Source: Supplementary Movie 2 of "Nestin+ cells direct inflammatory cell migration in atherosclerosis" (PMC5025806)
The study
The authors delete the chemokine gene Mcp1 from chosen cell types in atherosclerosis-prone ApoE-knockout mice on a high-fat diet, and follow inflammatory cells in the bone marrow, blood and artery wall.

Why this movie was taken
It is the Mcp1-deleted example in a comparison of leukocyte behaviour inside a living artery; a separate movie shows a control without Cre. The mouse is Nes-creERT2;Mcp1f/f;ApoE-/-, given tamoxifen to delete Mcp1 in nestin-expressing cells and fed high-fat diet for 5 weeks. It is anaesthetised, with the common carotid artery surgically exposed. Injected rhodamine 6G labels blood leukocytes. Single greyscale panel, Cy3 channel, 40x objective (NA 1.0), 4 x 4 binning. The printed clock runs from 0 to 46.4 s over 437 frames, about 0.1 s per frame if evenly spaced (the methods state 1.7 Hz, which does not match). Scale bar 10 µm.

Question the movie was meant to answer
How do labelled leukocytes behave in the carotid artery of this mouse, how many pass, and how fast do they move?

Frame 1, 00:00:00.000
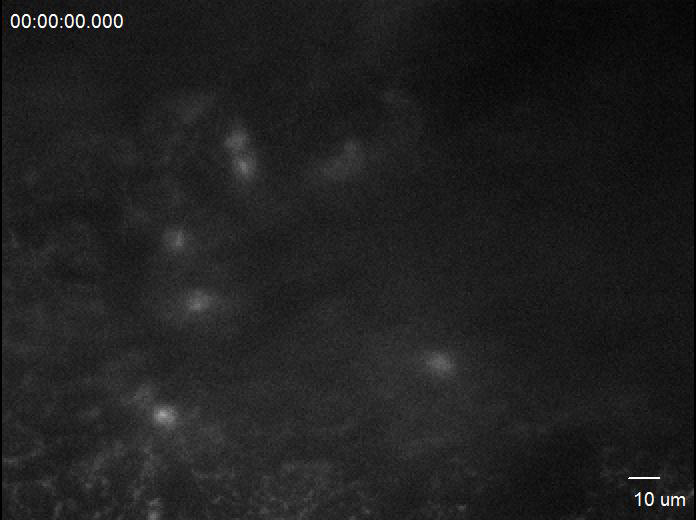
The artery is a carotid under atherogenic stress: high-fat diet in an ApoE-null mouse typically drives its endothelium to display selectins, integrin ligands and chemokines. Leukocytes normally race past in the bloodstream; at inflamed endothelium, selectins catch some so that they roll, and chemokine signals activate integrins so that some arrest and may cross into the wall. MCP1 acts through CCR2, chiefly on monocytes, both in releasing them from bone marrow and in recruiting them to vessels. Nestin-expressing cells include marrow stromal cells and some vascular cells, so deleting their Mcp1 could reduce supply, recruitment or both. Rhodamine 6G, which accumulates in mitochondria, does not distinguish monocytes from other leukocytes.

At the start, about six compact labelled bodies, roughly 8–10 µm across and so leukocyte-sized, lie scattered, two of them touching; fainter, blurred ones probably sit at other depths. Their rounded rather than streaked signals suggest slow or stationary cells close to the wall, since free-flowing cells would probably smear, depending on exposure time. The fine mesh along one edge is probably dye-retaining wall tissue. One frame cannot separate rolling from firm adhesion, or intravascular from tissue cells; displacement over the next seconds will test this.

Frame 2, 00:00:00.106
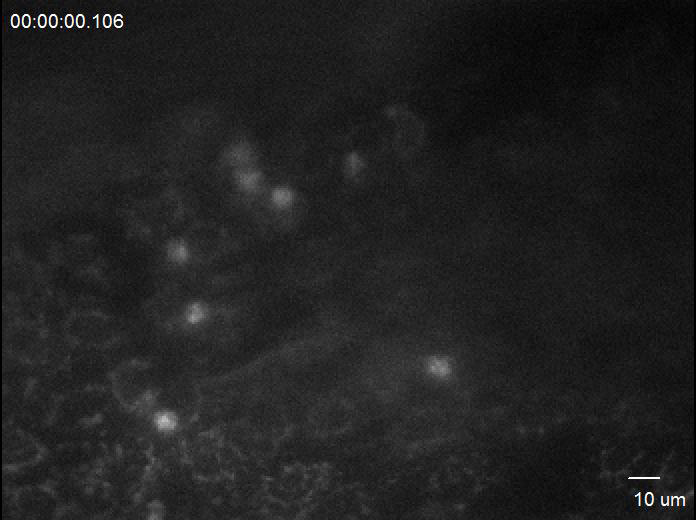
The artery wall probably shifts with a heartbeat or breath, carrying its attached leukocytes along. The persisting bodies all move roughly the same way but unequally: about 4–6 µm for those farthest from the mesh-like tissue and 1–2 µm for those nearest it, while the touching pair stays together. That graded drift suggests stretching or tilting tissue more than independent rolling. Curved outlines and mesh also sharpen, so the wall probably moved in depth too. An anaesthetised mouse heart typically beats every 0.1–0.2 s, so neighbouring frames can catch different phases; a 5 µm shift here would falsely read as nearly 50 µm/s.

One leukocyte now stands out beside the pair, where none was distinct before. It may have rolled out of the elongated blur nearby, which would mean over 100 µm/s, or simply come into focus. The others are probably adherent or already within tissue; whether they return to their starting positions will test this.

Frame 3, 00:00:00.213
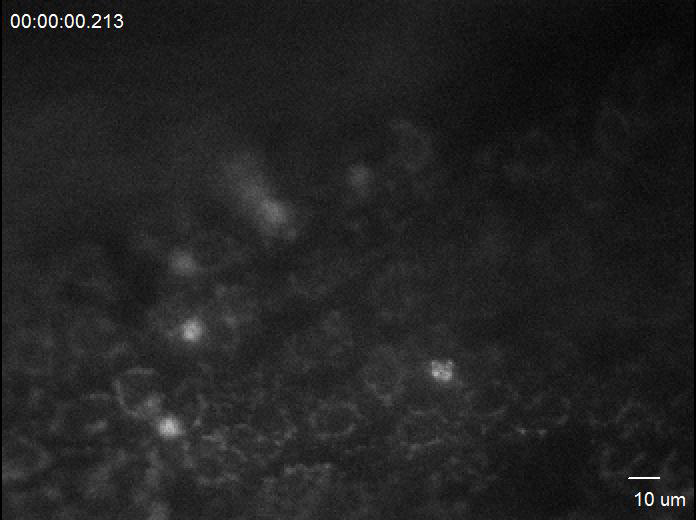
The artery wall is probably still deforming with pulse or breath while its attached leukocytes ride along. Most labelled cells shift toward the mesh-like tissue, again unequally: about 4 µm for those farther away and 1.5–2 µm for the two nearest it.

One leukocyte departs from this pattern. It moves about 6 µm, slightly across its neighbour's path, leaving roughly 3–4 µm that local tissue motion may not explain. That could be a short roll, but uneven stretching could do the same. The touching pair and its neighbour are now an elongated blur with one brighter end, so a cell may have moved during the exposure, but I cannot match identities.

More oval rims with dim centres, about 10 by 15 µm, appear across the wall as it shifts in depth. They probably are resident endothelial or other wall cells, with dye-loaded mitochondria surrounding unlabelled nuclei. This refines the earlier "mesh" into a cell layer, against which rolling can be judged.

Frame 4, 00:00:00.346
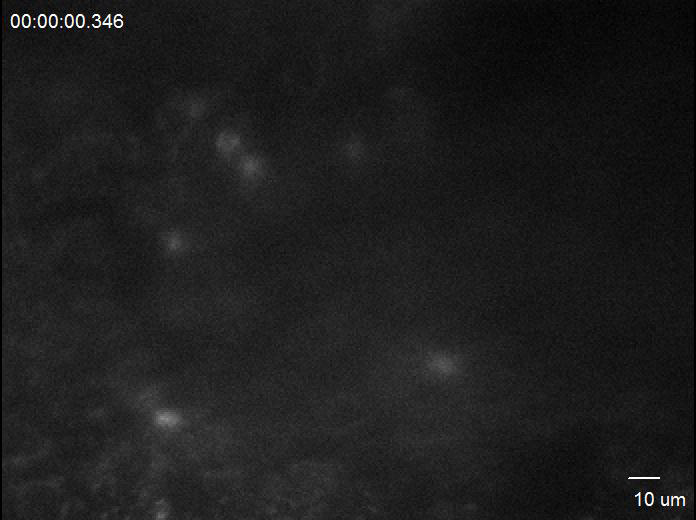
The artery wall now swings back and out of the focal plane, supporting pulse or breathing as the driver. Five matchable leukocytes reverse course, moving away from the cell-layer edge by about 2–3 µm nearest it and 7–9 µm farther out. The oval wall-cell rims fade almost everywhere, so their loss reflects changing depth, not changing dye content.

The elongated blur resolves into two leukocytes side by side, one with a dim centre, probably its unlabelled nucleus. Once the wall's own shift is allowed for, the one nearer the cell layer lies within about 1 µm of where it began, so it has probably held there all along. Its partner has edged a few micrometres away from it, and the leukocyte that appeared beside them two exposures ago is gone. The brighter end of the blur was therefore probably that newcomer, rolling past and then off.

One bright leukocyte in the middle of the group is no longer detectable, although its dimmer neighbour is. It may have released into flow or rolled away, or the tilting wall may have carried it out of focus. If it reappears in place when the rims return, it was probably adherent.

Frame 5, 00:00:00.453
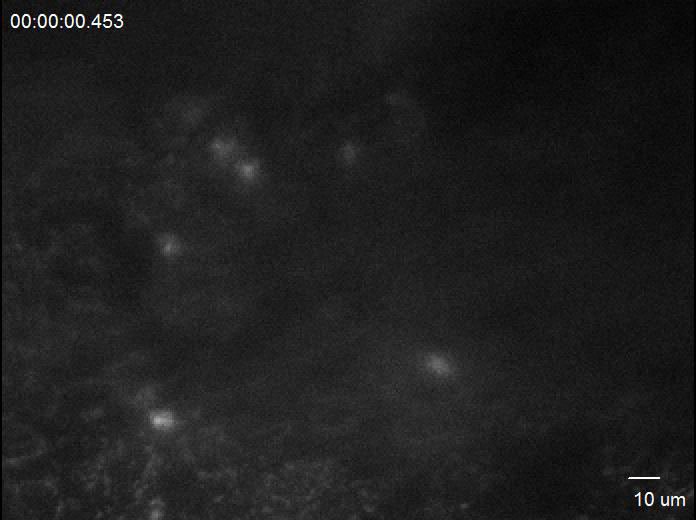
The artery wall is easing back in the opposite direction after its larger swing, and most leukocytes are carried with it. Five of the six clearest cells move in broadly the same direction by only about 1–2 µm, as does a bright spot in the wall-cell layer. Taken alone, that displacement would read as 10–20 µm/s, a plausible slow-rolling speed, but the shared motion makes wall movement the better explanation.

The side-by-side leukocytes now behave differently. The one nearer the cell layer moves with the wall and is probably firmly held. Its partner moves nearly 4 µm, so the gap between them has grown from about 8.5 µm at the start to about 11 µm; it is probably rolling slowly away through selectin bonds that keep breaking and re-forming. The dim centre of one fades as focus changes.

Wall-cell rims sharpen mainly along the tissue edge, so the wall is only partly back in focus. The missing bright leukocyte has not clearly reappeared, leaving release and defocus both possible. No newcomer is evident, but free-flowing carotid cells could cross the field between exposures.

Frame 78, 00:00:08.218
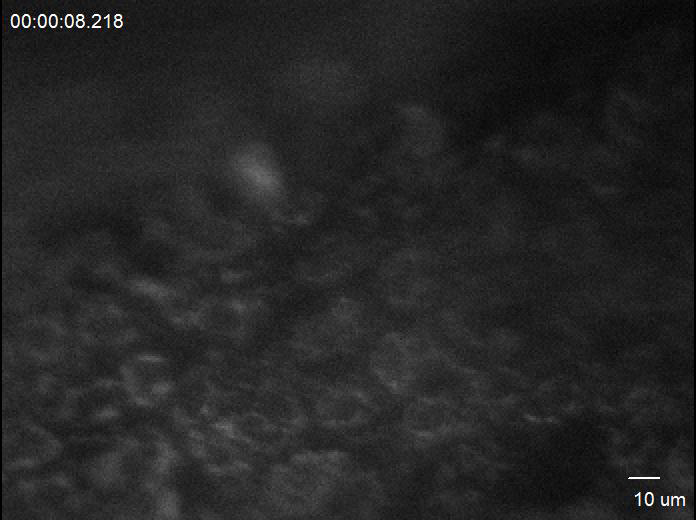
Over about eight seconds the wall has kept its own cells but exchanged most of its leukocytes, so many of these contacts are brief, selectin-type tethers and rolls. The oval wall-cell rims return to matching places when the wall reaches a similar position. The leukocytes differed in how long they stayed. The brightest near the cell layer was gone within about 1 s. Another among the wall cells crept only about 10 µm over 6–7 s, roughly 1.6 µm/s, and then was lost within two exposures, so even a long contact could fail.

One of the original pair has held its site throughout, probably through activated integrins; its partner rolled away in the first few seconds. The elongated body now at that site, with two bright spots about 6 µm apart, is this held leukocyte plus a newcomer. The newcomer rolled in over several seconds at about 11 µm/s, touched the held cell and is pivoting around it, so the resident may be an obstacle or a docking partner for passing leukocytes.

A round leukocyte near the layer was bright 0.4 s ago and lost one exposure later, through either flow or defocus. MCP1's effect remains open.

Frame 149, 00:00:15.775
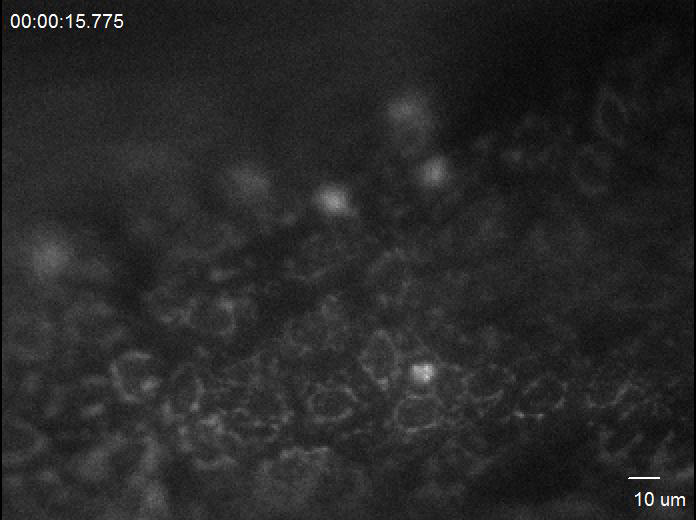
Leukocytes have repopulated the same patch of artery wall, and several are rolling rather than held. The wall-cell rims match those seen seven seconds ago, yet six compact leukocytes now lie over them, most where none was evident before. All six can be followed through the latest wall swing.

One, in the group away from the main cell layer, shifts steadily toward its neighbour in each exposure. It covers about 20–27 µm in 0.43 s, while wall-cell rims near its starting point return to within about 3 µm. Wall motion cannot explain that; roughly 45–60 µm/s fits rolling, probably through selectin bonds breaking and re-forming under flow. The leukocyte among the wall cells is also rolling, but slowly. It slips only about 3 µm past its neighbouring rim in this swing, yet it has advanced about 11 µm over the past 1.7 s, always the same way. That is about 6 µm/s, far faster than crawling, and much of it comes in short hops at the fastest wall shift.

The blurred round leukocyte at the original pair's site is the survivor. It has stayed beside the same rim while others rolled up to it and left, which fits firm integrin-mediated adhesion. Without the control, none of this isolates MCP1's effect.

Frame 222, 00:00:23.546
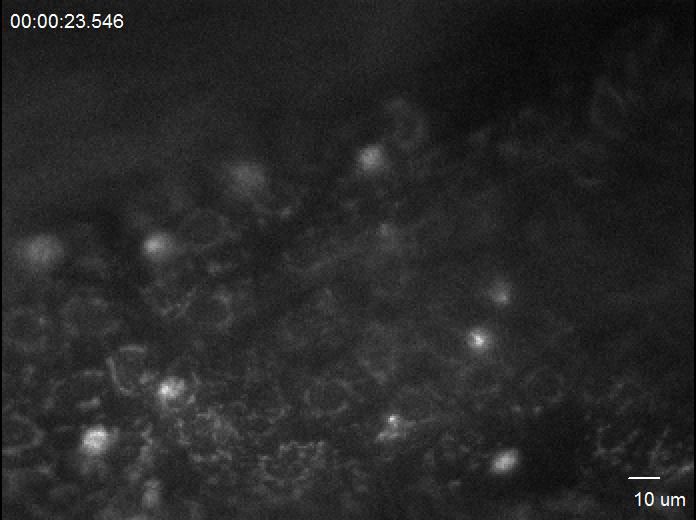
The inflamed artery now holds leukocytes at several stages of contact at once: about ten compact cells against six before, over the same wall-cell rims. Recruitment to this patch has been busy for several seconds, with about eight to ten cells in most wall swings.

Two leukocytes show rolling turning into arrest. One on the far side of the field slowed from about 20 µm/s to under 1 µm/s over roughly 4 s and stopped. Another slid in among the wall cells at about 12 µm/s and, by about 22 s, had come almost to rest beside a rim. More bonds, and then chemokine-activated integrins, probably do the braking. The neighbour of the second still moves roughly 7 µm in 0.43 s, about 16 µm/s, and farther away another rolls about 6 µm in the same direction.

The original pair's survivor keeps its site. The other blurred leukocyte lies near an earlier cell's place, but that earlier cell left within about a second, the place stood empty, and this one has only just rolled in. Similar position alone does not mean adhesion.

One labelled cell smears into a streak of 40 µm or more in a single exposure, consistent with free flow.

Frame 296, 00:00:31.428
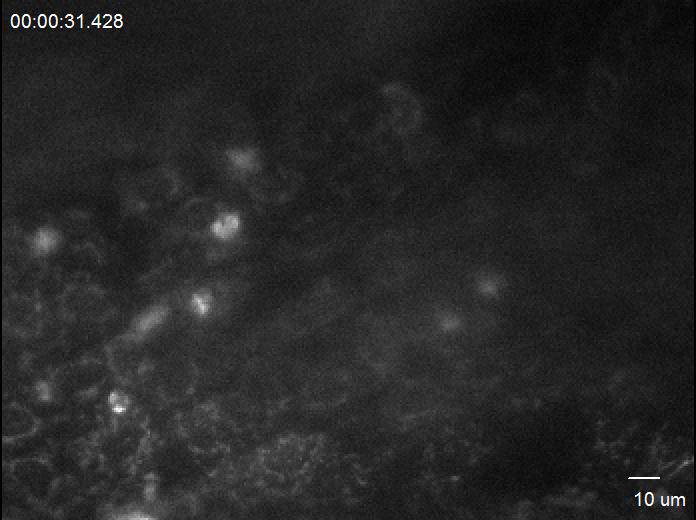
Inflamed endothelium is now holding some leukocytes firmly while others roll past them. The leukocyte at the original pair's site and the one that braked to a halt on the far side have both kept their places for the whole interval, each returning to within 1–2 µm after every wall swing. A third was captured beside the far one: it rolled up at about 28 s, touched it, pivoted around it for about 2 s and then parted from it. These two now lie about 17 µm apart and the gap is still widening slowly. The blurred cell near the field's edge is new, arriving in a place its predecessor left seconds earlier.

Arrest also failed. The leukocyte that had come to rest among the wall cells crept at under 1 µm/s for about 8 s, a second cell rolled up to it and left, and at 30.3 s it too was gone within one exposure. Its place stayed empty for a full wall swing, so the roller now starting there is a different cell.

Among and beside the wall cells, three leukocytes advance about 9–13 µm in 0.43 s, all the same way, or roughly 20–30 µm/s. A fourth appears to hop nearly 30 µm, mostly between two exposures, if it is the same cell. The rollers step farthest as the wall swings most, so pulsatile flow probably pulls them loose in bursts.

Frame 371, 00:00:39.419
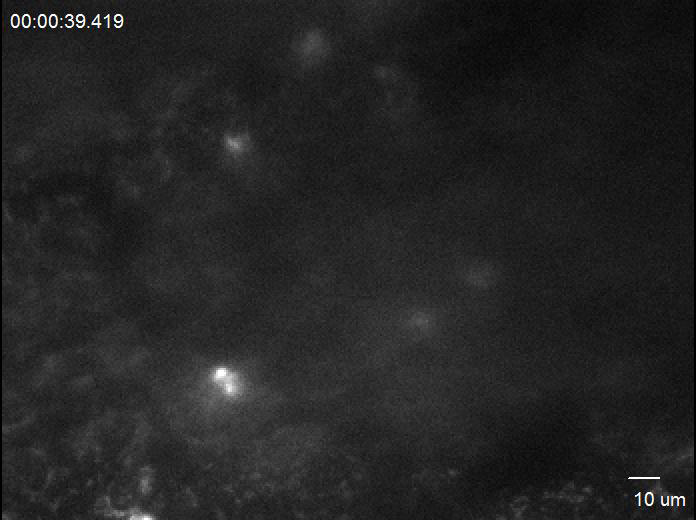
Inflamed endothelium keeps cycling leukocytes through capture, rolling and release. The earlier cluster of rollers has gone from its places and other leukocytes line the same wall.

The brightest cell, with two lobes about 5 µm apart, advances roughly 10 µm in 0.43 s while held cells return to within about 1 µm, so it rolls at near 24 µm/s. Its lobes also change angle, as expected of a tumbling cell, although two attached cells are possible. Two other leukocytes, bright early in this swing, vanish during its fastest shift and do not return when the wall does; they were already rolling slowly, and a surge of flow probably tore them loose. Just before, streaks totalling nearly 50 µm cross between wall-bound cells, probably a free-flowing passage.

Of the far pair, one holds its site while the other has moved steadily away, widening the gap from 17 to about 22.5 µm. It slid at nearly 1 µm/s until about 38 s and has since stopped. That gradual slowing is the sequence expected as selectin rolling gives way to integrin arrest, here without any detachment. The leukocyte at the original pair's site still holds.

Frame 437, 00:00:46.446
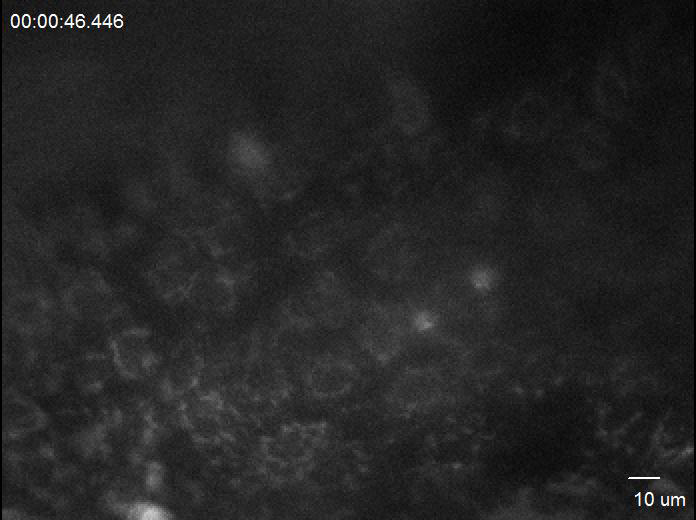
Rolling has paused in this patch of inflamed artery, leaving three leukocytes that behave as firmly held. The two-lobed roller and the leukocyte farthest from the main cell layer are gone and appear nowhere in the latest wall swing, so both probably moved on or detached. The last slow roller among the wall cells left just over a second ago.

The far pair keeps its spacing at 22–23 µm through all seven seconds. The member that had been sliding away has therefore stayed arrested, and its companion has held longer still. The third leukocyte, at the original pair's site, stays within roughly 2 µm of its place relative to a neighbouring wall-cell rim, and has done so since the start. All three survive the fastest wall jump, about 13 µm for the third and 5 µm for the pair, followed by slower recoil. Their contacts withstand the motion that coincides with others' loss, which fits activated integrins; entry into the wall remains possible, especially for the third.

No rollers or streaks appear in this swing, but other swings had several: traffic is intermittent, and without the control it says nothing specific about MCP1.

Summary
High-fat diet in an ApoE-null mouse typically leaves carotid endothelium inflamed. Selectins then slow passing leukocytes, and chemokine-activated integrins stop some of them. In this artery, leukocytes repeatedly reached, rolled along and left the wall over 46 s, while its resident cells, seen as dye-loaded rims around dark nuclei, stayed in place and swung with pulse or breath. About six leukocytes were present at 0 s; most were gone by 8.2 s. Traffic peaked between about 15 and 37 s, with eight to ten cells in many swings, and fell to three held cells by 46.4 s. One leukocyte held the same site from the first swing to the last while others rolled up to it, pivoted and left. A second rolled in, braked and held from about 22 s; a third reached it at 28 s, slid away at about 1 µm/s and stopped by 38 s. Others failed: one crept for nearly 7 s and another for about 8 s before each was lost. Contacts therefore range from sub-second rolling to adhesion lasting the whole movie.

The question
The movie answers this partly. Most leukocytes roll, all broadly the same way; few arrest. Rollers compared at matching points of the wall swing, which cancels most wall motion, move mostly at 5–20 µm/s, median about 11. Some single swings show 16–30, and one 45–60; the fastest are undercounted. Roughly 35–70 rolling tracks can be linked, including broken and repeated ones, so the number of passages is known only to order of magnitude. By a 20 s criterion used in other carotid work (PMC3264598), two leukocytes are clearly firmly adherent, and the third only if its slow slide is ignored. In the control movie, about a dozen leukocytes keep their places for all 46 s and rolling is much sparser. This field thus shows less firm adhesion and more rolling, as weaker chemokine-driven arrest would predict. But it is one field per genotype, and the control cells are clustered, so the effect of Mcp1 deletion is not established here.

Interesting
First, arrest can be reversed. The leukocyte that braked among the wall cells, from about 12 µm/s to under 1, vanished within one exposure at 30.3 s, soon after another cell had rolled against it. This could be integrin bonds failing before firm adhesion matures, or a collision loosening it. I am confident of the loss, not the cause; tracking sparsely labelled cells while blocking LFA-1 or VLA-4 would test it.

Second, flow pulses may gate rolling. Rollers step farthest, and several leukocytes vanish, during the fastest wall shifts. The apparent rhythm is about 2.35 per second, which could be breathing or a heartbeat near 7 per second sampled too slowly; in the latter case the apparent order within a swing is not the real one. Confidence is low to moderate; ECG- and respiration-gated fast imaging would separate these.

Third, held leukocytes may catch others. Rollers touched and pivoted around held cells at about 7–8 s, 25–29 s and 28–31 s, and one of them then arrested nearby. Leukocytes can bind one another through L-selectin and PSGL-1, but a shared rolling lane or local flow disturbance could do the same. Confidence is low; blocking L-selectin, or comparing encounters with chance, would distinguish them.

